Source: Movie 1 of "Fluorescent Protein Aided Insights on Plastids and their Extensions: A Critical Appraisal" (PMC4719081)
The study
A review of what fluorescent proteins targeted to plastids have shown in living plant cells, with some new imaging by the authors. One topic is the naming of plastid extensions: "chloroplast protrusions" (CP), described mostly from electron micrographs, and "stromules", thin stroma-filled tubules described mostly from live fluorescence imaging. Earlier work separated the two with a shape index (extension length relative to its radius at the base) measured on still images.

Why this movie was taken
To follow a single chloroplast in a living plant expressing the stroma-targeted tpFNR:GFP. The species is not stated for this movie; probably Arabidopsis. Top panel: false-coloured fluorescence, with chlorophyll autofluorescence in green and stroma (GFP) in orange. Bottom panel: the same frames reduced to a line tracing of the plastid boundary. No clock or scale bar is visible in the supplied frames, and the frame interval is not given. The file has 672 frames but only about 113 distinct ones, so many are repeats.

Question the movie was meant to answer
What do the outline and any stroma-filled extensions of one chloroplast look like over time, and how do they compare with the two named categories?

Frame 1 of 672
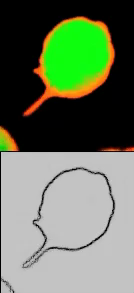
A single chloroplast is being followed in a living plant cell. Its double envelope encloses stroma, the enzyme-rich fluid where carbon is fixed, and within it the thylakoids, whose chlorophyll captures light. The tpFNR transit peptide carries GFP through the envelope import machinery into the stroma, so GFP reports where stroma reaches and chlorophyll autofluorescence marks the thylakoid-bearing body. In other work, stromules extend and retract within seconds to minutes, bend and branch, and are linked to the cytoskeleton and the ER. Watching one plastid over time tests whether "protrusion" and "stromule" are separate structures or passing shapes of the same flexible envelope.

At the start, the chloroplast already bears a stromule-like tubule about half as long as its body is wide. GFP fills it to the tip with no detectable chlorophyll, so stroma and envelope have extended while the thylakoids stayed behind. Its flared base runs into a thicker pocket of thylakoid-free stroma along the adjoining edge, possibly a reserve for extensions. A short beak juts out nearby and a low bulge swells on the far side; both are closer to protrusions. One organelle thus spans both categories at once, but a single frame cannot say which extensions are growing or retracting.

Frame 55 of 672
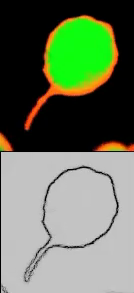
The stromule lengthens, recoils and lengthens again, ending at roughly two-thirds of the body's width with a gentle bend. It first stretches thin, then swells partway along and shortens into a stubby tubule with a swollen end, and finally draws out slim once more. The swelling suggests that stroma pooled as the envelope shortened, instead of all draining back into the body. A likely cause is a tip pulled by the cytoskeleton or held at a membrane contact such as the ER, let go, then caught again; neither partner is labelled, so pressure from the moving cytoplasm remains possible. During the last lengthening the body also shifts away from the tip by about a fourteenth of its width, which could supply up to two-fifths of the gain; a held tip and a pulled tip may both contribute.

The nearby beak sinks into the outline, shoots out again sharply at the same place, broadens into a peak and subsides to a slight corner, so that "protrusion" was transient but reused one site. The stromule's base stays put on the body and its stroma-rich pocket persists, while the chlorophyll-bearing body barely changes shape. Remodelling is therefore confined to envelope and stroma, and a shape index would score this same tubule differently from moment to moment.

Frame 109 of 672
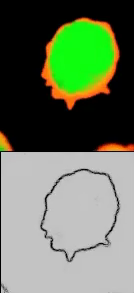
The chloroplast takes its stromule back in and sends out several short protrusions instead. The tubule first lengthens a little more, from about two-thirds to three-quarters of the body's width, while it curves and its neck narrows to a thread. It then loses about a third of its length abruptly and goes on shortening more slowly, widening into a club and a stout stub before merging into a broad stromal shoulder. The thread-like neck did not lead to shedding, since the tubule soon had a wide, GFP-filled base again. A sudden drop followed by slower, thickening retraction fits loss of a tip pull or anchor, with envelope tension driving the recoil and stroma draining into the body.

As the stromule shortens, a beak appears on the neighbouring flank and broadens into a jagged ridge. Small bumps then rise along the stroma-rich edge; one sharpens into a spike, and a hook stands farther along. Returned stroma and slack envelope may supply these, but several pointed sites suggest local pulling as well. The chlorophyll-bearing body keeps its shape. One plastid has thus passed from "stromule" to "protrusions", and even the seemingly fixed stromule base proved temporary.

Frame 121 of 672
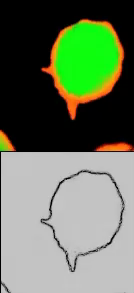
The chloroplast consolidates its scattered protrusions, drawing some in while one spike grows toward a stromule. The jagged ridge and the hook sink into the outline first, while the spike on the stroma-rich edge lengthens from about a sixth to more than a quarter of the body's width. The spike stays filled with GFP and keeps a tapered base. The stromal shoulder beside it flattens into that base, so nearby stroma and slack envelope were probably drawn into the growing extension.

Only after the flank had smoothed does a new, narrow beak shoot from it. The chloroplast shifts slightly away from that side, but the beak's tip also reaches beyond the earlier edge, so a stationary anchor alone cannot explain it. Local outward pulling is more likely, since general pressure should not favour two sharp points while neighbouring projections collapse. The thylakoid-bearing body again keeps its shape. The growing spike suggests that a "protrusion" can be an early stage of a stromule as well as its remnant.

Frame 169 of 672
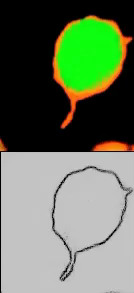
The growing spike becomes a stromule, lengthening from about a quarter to just over two-fifths of the body's width. First its tip advances and the taper turns into a parallel-sided tubule with a hooked end. Then the tip stays almost in place while the chloroplast body shifts away from it, and the hook straightens, the base is drawn into a funnel and the neck thins. This sequence fits a tip pulled outward, then held, perhaps at the ER or actin, while the body moves. The tubule ends kinked, with its far part thicker than its neck, so stroma is unevenly distributed along it but still continuous.

The flank beak persists at first, then collapses into a rounded shoulder that flattens. Late and abruptly, a new beak appears on the opposite side, again suggesting local pulling. The thylakoid-bearing body stays rounded. This supports the earlier suggestion: here a "protrusion" was an early stage of a stromule, while the flank beak never became one.

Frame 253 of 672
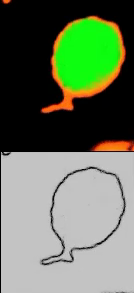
The chloroplast grows its longest stromule so far, and then the tubule recoils. The tip turns sharply sideways and advances in steps with pauses, carrying GFP-filled stroma out until the tubule spans roughly nine-tenths of the body's width. It slims as it stretches, and the elbow creeps toward the body, as expected if the tip is pulled along a new path. In other work, kinks form where two microtubules cross (PMC5815851), so microtubules, actin or ER could guide this turn; none is labelled. At full length the arm swings outward, leaving only a kink near the base, and as recoil begins even that smooths almost into a curve. Any hold at the elbow was therefore weak or brief.

Recoil is faster than growth: the tubule loses over a third of its length in one abrupt step and soon half, then thickens as stroma broadens its base. This again fits a tip letting go under envelope tension. A blunt spur then stands near the former elbow, pointing away from the arm, possibly a second pulling site or an incipient branch.

The opposite beak collapses early, and the thylakoid-bearing body barely changes. A single shape index would miss both the bend and the spur.

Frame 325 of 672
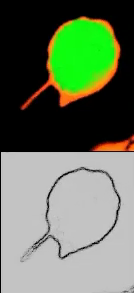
The chloroplast briefly branches its stromule, takes both branches back, and builds a new stromule from another site at the second attempt. As the old arm keeps shortening, the elbow spur grows to about a quarter of the body's width, supporting the earlier idea of an incipient branch. Opposing growth and shortening on one stroma-filled neck favour separate forces at each tip over general pressure. Both branches then quickly merge into a stout stub, which broadens into a pointed, stroma-rich protrusion.

Before that stub subsides, a small beak rises on the neighbouring flank and disappears again. A slender tubule then springs from almost the same place and lengthens into a straight stromule, just over half the body's width. A failed and a successful extension from one site suggest that something local there, in the envelope or beside it, favours pulling. The body starts shifting toward the tip only as the tubule lengthens, so the tubule was not drawn out by a retreating body; probably the tip is pulled along an unlabelled microtubule, actin or ER track, perhaps tugging the plastid too. GFP shows continuous stroma to the tip. Here again, stromule became protrusion, while the thylakoids stayed behind.

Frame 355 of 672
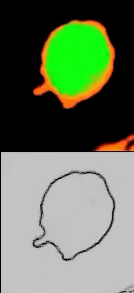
The chloroplast loses most of its new stromule in one rapid recoil, but a stub survives. Between two successive images the tubule drops from just over half the body's width to about a quarter and thickens. It had lengthened progressively, so this again fits a lost tip pull or anchor. Shortening then nearly stops; the stub stays stromal and ends with a rounded, slightly bent tip, perhaps still weakly held.

The neighbouring protrusion blunts into a broad stromal shoulder, which shoots out a thin spike about a tenth of the body's width long. The spike soon sinks back into a point, then a blunt knob. Its narrow, brief reach fits local pulling that failed to hold.

The body keeps drifting roughly in the stromule's former direction after the recoil, but at less than half its earlier pace. Tugging by the tip may therefore have contributed to the earlier movement, as reported for stromule-directed chloroplast movement in other leaves (PMC5815851), while cytoplasmic movement could account for the rest. One stromule has become a "protrusion", while another protrusion briefly sharpened without becoming a stromule.

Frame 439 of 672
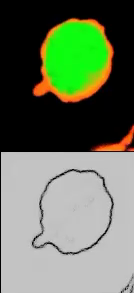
The chloroplast makes one fleeting attempt at a new extension and then settles into a calmer phase. A bulge on the flank beside the stub shoots out a thin, GFP-filled spike about a sixth of the body's width long, nearly matching the stub; by the next image it is gone. Such brief reach and complete recoil fit local pulling that failed to hold.

The stub left by the last stromule persists, its tip hardly moving. Midway, stroma fills the angle at its base, making it a broad triangle, and it slims and lengthens slightly as the body shifts back; it ends thicker than it began. Stroma has probably flowed in beneath a tip that is still weakly held. The envelope may instead simply have relaxed to a low-tension shape; without labelled microtubules, actin or ER, this movie cannot distinguish the two.

The neighbouring protrusion sinks gradually, its apex alternating between pointed and blunt, until it merges into a smooth stromal rim, as if relaxing after local pulling had faded. The stroma-rich crescent and rounded thylakoid body persist. The extensions again behave independently, arguing against a change in pressure throughout the plastid. The stub would be called a "protrusion" in a still image, though here it is known to be a stromule's remnant.

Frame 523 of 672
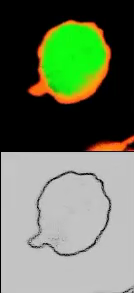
The chloroplast stays in its calm phase: it keeps the stromule remnant as a wide-based stub and makes only one brief attempt at a new extension. Early on, the flank beside the stub puts out a sharp, GFP-filled beak less than a tenth of the body's width long, which soon sinks back to a low bulge. It rises farther from the stub than the previous flank spike did. Local pulling that failed to hold is the likely cause, and envelope and stroma there can evidently still deform quickly.

The stub's rounded tip then becomes more pointed and moves out by about a twentieth of the body's width while the body stands still. It soon slips most of the way back, and afterwards simply travels with the drifting body. Its base remains a broad stromal funnel. A brief, gentle pull at the tip would explain this better than simple relaxation, the alternative I left open, but there is no lasting regrowth.

The thylakoid-bearing body and stromal crescent change little. A still image would show one stable "protrusion", missing both its stromule origin and the short-lived beak.

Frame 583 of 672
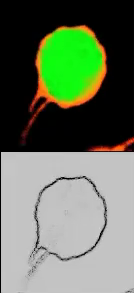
The chloroplast ends its calm phase abruptly, sending out two slender stromules, one just after the other. First the old stub shortens and rounds into a knob, so any hold on its tip was weak or temporary. Meanwhile a thin spike appears beside it and vanishes. A dim, flat pad then spreads along the nearby stroma-rich pole and narrows to a T-shaped projection, as if its end were drawn sideways along an unseen track or membrane. A small hooked projection replaces it close to where the spike had stood.

A tubule then reaches about two-thirds of the body's width from that site within a single image interval, and soon about three-quarters; so fast a rise is either very rapid pulling or partly a tubule swinging into focus. The knob becomes a corner at first and extends only afterwards, to over a quarter of the body's width. The body shifts slightly toward the tips, so its retreat did not draw them out. Their shared direction suggests pulling along a common microtubule, actin or ER path, though drag from streaming cytoplasm would also align them. Dim GFP in the shafts fits thin columns of stroma; the thylakoid body stays rounded. A stromule's remnant can evidently become a stromule again.

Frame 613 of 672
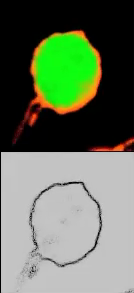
The two stromules trade places as the longer one: the neighbour recoils while the tubule from the old stub's site extends. The opposite changes begin at once, the neighbour shrinking from about three-quarters to just over half the body's width as the other catches up, until the pair run closely parallel with ends nearly indistinguishable. Then, rather abruptly, the old-stub tubule draws out thin and dim to about two-thirds of the body's width, while its neighbour shortens to below a third and collects GFP-filled stroma in a club-like end. The long tubule is not steady either: it shortens and thickens briefly, then draws out again. I follow each by its base, since overlap leaves some doubt about which tip is which and whether they touch.

Opposite length changes in near-parallel tubules argue against streaming drag alone, the alternative I kept open; probably one tip is pulled along an unlabelled microtubule, actin or ER track while the other has let go. The swollen end suggests stroma was trapped beyond a narrower neck during recoil.

The body drifts toward the tips, again ruling out retreat as the cause. At the opposite pole a stroma-filled bulge sharpens into a corner, and the thylakoid body stays rounded.

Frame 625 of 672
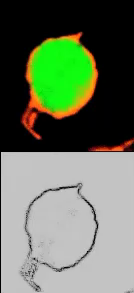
The chloroplast redirects its longer stromule instead of withdrawing it. The distal end first curls into a hook, then swings sideways beneath the body, and the bend moves toward the base and sharpens into an elbow. The tip travels roughly two-fifths of the body's width while the body shifts far less, so buckling against the advancing body cannot explain the turn alone. Probably the tip was transferred to another unlabelled track; in other leaves, stromules have been seen to move from one microtubule to another (PMC5815851), and actin or ER remain possible. The tubule keeps nearly all its length, and its dim shaft brightens and thickens, suggesting stroma has refilled it, though a focus change could contribute.

The club-like neighbour now appears to meet the elbow; contact or overlap is possible, and continuous GFP does not show fusion.

At the opposite pole, the stromal corner sharpens into a hooked spike about a tenth of the body's width. Its tip stays nearly in place as the body drifts away, so retreat from a held tip could draw out the envelope here, as it probably helped to do for the second stromule.

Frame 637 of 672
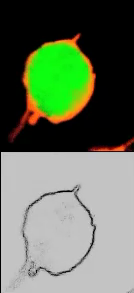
The chloroplast loses the sideways arm of its stromule, then quickly re-extends the tubule in nearly its former direction. The elbowed arm disappears first, leaving a blunt, gently bent tubule about two-fifths of the body's width long. It then straightens, dims and reaches about half. Its tip advances farther than the body drifts, so new pulling along an unlabelled microtubule, actin or ER track is likely, and the sideways hold I inferred was brief.

The club-like neighbour comes clear of the elbow, so their meeting was overlap or passing contact, not stable fusion. It rounds into an oval on a barely resolved neck, then becomes a short stub broadly joined to the body. The closed loop in its tracing was therefore probably not shedding, and stroma can drain back.

At the opposite pole, the spike's tip again stays nearly in place as the body retreats, and its broad base narrows into a slender neck, strengthening the held-tip explanation. A tiny stromal peg appears on the adjoining flank and persists.

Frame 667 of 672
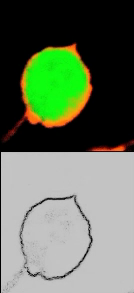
The chloroplast takes in its other extensions while its remaining stromule shortens and redraws. The tubule first thickens and brightens with GFP-filled stroma, shrinking to about two-fifths of the body's width with a bead-like end. It then thins, dims and reaches about half; its tip meets the edge of the view, so its full length is uncertain. The tip outpaces the drifting body, again fitting release followed by renewed pulling, probably along an unlabelled microtubule, actin or ER track.

The neighbouring stub briefly encloses a small gap with the stromule, then broadens into a stromal shoulder at its base. Contact or overlap could explain the gap.

At the opposite pole, the spike now travels with the body, widens at its base and finally collapses into a short beak. The held tip I inferred has therefore slipped or let go. The flank peg also flattens, and a low corner forms farther along, while the thylakoid body stays rounded. "Stromule" and "protrusion" have remained interchangeable states of one envelope.

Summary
This chloroplast's flexible envelope draws GFP-filled stroma into extensions and takes it back, while the chlorophyll-bearing thylakoid body stays rounded. Times are frame numbers, since the interval is unknown; a new image comes only about every six frames, so "rapid" means between successive images.

A stromule half the body's width long (1) shortened and re-extended (by 55), reached about three-quarters (67–73), then merged into a stromal shoulder as short protrusions appeared (by 109). One spike grew into a second stromule (121–169), which bent, reached about nine-tenths of the body's width (235) and lost half its length (by 253). It branched briefly and collapsed. A flank beak failed (301), then a third stromule grew from nearly the same place (313–325) and shrank to a stub in one image interval (by 331). A calmer phase followed (355–523), broken by a fleeting flank spike (361) and beak (451–457). Two stromules then extended in succession (577, 583) and changed length in opposite directions (by 613). The longer one was redirected (by 625), lost its sideways arm and re-extended (by 637), and remained at 667 beside a stromal shoulder.

Local tip pulling, holding and release, against envelope tension, probably drives this. In other leaves, stromules extend along microtubules and anchor to actin (PMC5815851), and can recoil when an ER contact breaks (PMC10726010); none of these is labelled here.

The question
The movie answers it partly. For this plastid, the outline changed repeatedly among smooth rim, beak, stub and long tubule, all filled with stroma and without detectable chlorophyll. "Protrusion" became stromule (121–169 and 571–583), and stromule became protrusion (73–109 and 325–355). The frame 355 stub would look like a protrusion in a still image, yet it was a stromule's remnant. A shape index therefore described momentary states here, not two fixed structures. Some beaks never became stromules, so not every protrusion is an early stromule. One plastid, with no time scale, no electron microscopy and no envelope marker, cannot show that the categories are equivalent in general.

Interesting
1. Neighbouring extensions changed length in opposite directions (253–277 and 583–613), suggesting separate forces at each tip. Confidence is moderate, because overlap blurred the later pair. Image microtubules, actin and ER alongside the stroma, then sever single tubules with a laser or disrupt each partner.

2. Sites were reused. A stromule grew where a beak had just failed (301–313), another close to a vanished spike (547–577), and another from the old stub (355–583). A residual contact or local envelope property could favour reuse. Confidence is low to moderate: one plastid, with few events. Map initiation sites on many plastids in three dimensions, with ER and envelope markers.

3. The spike at the opposite pole kept its tip nearly in place as the body drifted away (613–637), then travelled with the body and collapsed (by 667). The second stromule also lengthened partly as the body left a nearly fixed tip (145–163), whereas the third stromule's tip advanced while the body moved toward it (313–325). Plastid movement and tip pulling may thus both draw out extensions. Confidence is moderate for the motion, low for anchoring. Track tips against actin and ER junctions, or displace plastids with optical tweezers.

